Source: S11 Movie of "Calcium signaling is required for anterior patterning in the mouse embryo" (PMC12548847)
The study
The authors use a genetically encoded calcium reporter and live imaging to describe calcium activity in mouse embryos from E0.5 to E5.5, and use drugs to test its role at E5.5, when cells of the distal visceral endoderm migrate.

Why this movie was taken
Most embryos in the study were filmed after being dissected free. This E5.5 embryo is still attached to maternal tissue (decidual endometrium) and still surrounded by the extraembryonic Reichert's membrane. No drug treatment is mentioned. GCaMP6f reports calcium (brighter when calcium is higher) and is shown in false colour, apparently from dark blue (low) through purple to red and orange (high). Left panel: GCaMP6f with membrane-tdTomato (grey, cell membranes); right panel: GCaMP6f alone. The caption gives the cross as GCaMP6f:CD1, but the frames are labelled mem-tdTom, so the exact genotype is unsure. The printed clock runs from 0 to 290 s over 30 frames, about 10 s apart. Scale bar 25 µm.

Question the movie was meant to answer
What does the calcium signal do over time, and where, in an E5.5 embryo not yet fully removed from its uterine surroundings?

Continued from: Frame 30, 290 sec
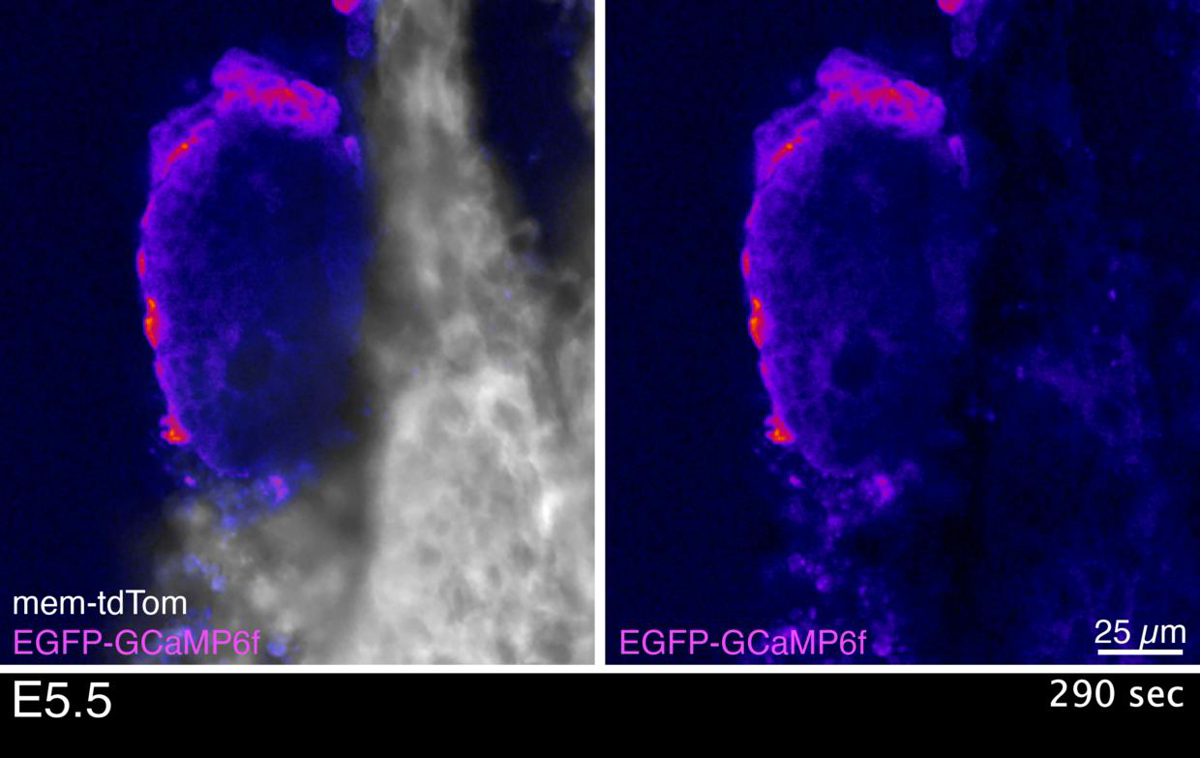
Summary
This E5.5 egg cylinder, still beside decidua, keeps an uneven GCaMP6f baseline: a few flattened rim cells and the cap (probably ectoplacental cone) stay bright throughout, while inner tissue is dim. Brief pulses in single cells or small patches sit on this baseline. On the rim away from the decidua, a strip beside the brightest pair fires at 70, 110 and 160 seconds; the pair's inner part pulses at about 40, 80, 140, 220 and 240 while its core stays level; the cell on its cavity side spikes at 110 and more weakly at 270; a cell farther toward the cap is high at the start and fires at 230. Inner patches rise near the cavity at 50, 100–130 and 260 seconds, and deep beneath the cap at 120–150. At 290 a cell beyond the cap brightens sharply.

Cells in general make such pulses by releasing stored calcium or opening membrane channels, then pumping it away; the movie does not identify the route. No clear wave is visible. The embryo drifts by only about 2.5 µm, and steady neighbours argue against focus as the cause of the stronger pulses.

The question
The movie answers this partly. In an embryo still attached to maternal tissue, calcium activity persists as brief, local, mostly unsynchronised pulses, chiefly in the surface layer away from the decidua, with weaker and sometimes slower ones inside. Most surface pulses fill one frame, so they last under about 20 seconds. A dissected E5.5 embryo in the same study also shows brief, local surface pulses, typically lasting 10–55 seconds, on both sides of the embryo. The activity is therefore not simply a product of removal from the uterus. Different sampling and display prevent a comparison of rates. Surface dominance may be overstated, because depth dims inner and decidua-facing cells. One plane every 10 seconds would miss faster or out-of-plane spread, and another recording in the study is described as showing a wave from visceral endoderm into epiblast. Without lineage markers, visceral and parietal endoderm cannot be told apart securely.

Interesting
1. The strip inside the rim pulses three times, 40–50 seconds apart, then does not clearly keep that spacing, while the outer flattened cell barely changes. Visceral endoderm might fire repeatedly beneath quiet parietal endoderm. Confidence is high for the pulses, low for identity and rhythm. Fast volumetric imaging with a visceral endoderm marker, such as Afp or Ttr reporters, would test this.

2. The brightest pair combines a core that stays bright for all 290 seconds with an inner part that pulses. The core might hold high calcium, carry more reporter, or be damaged by dissection, with a pulsing neighbour beneath it. The contrast is clear, its cause unknown. A ratiometric calcium sensor with a dye for dying cells would separate these.

3. Inner patches have two time courses: single-frame or near single-frame pulses near the cavity at 50 and 260 seconds, and slower ones of about 30–40 seconds at 100–130 and 120–150. Epiblast and extraembryonic ectoderm might both signal, independently of the surface. Confidence is moderate that they are transients, low on tissue and independence. Tissue-restricted GCaMP, longer three-dimensional recording, and blocking store release or gap junctions would test source and coupling.

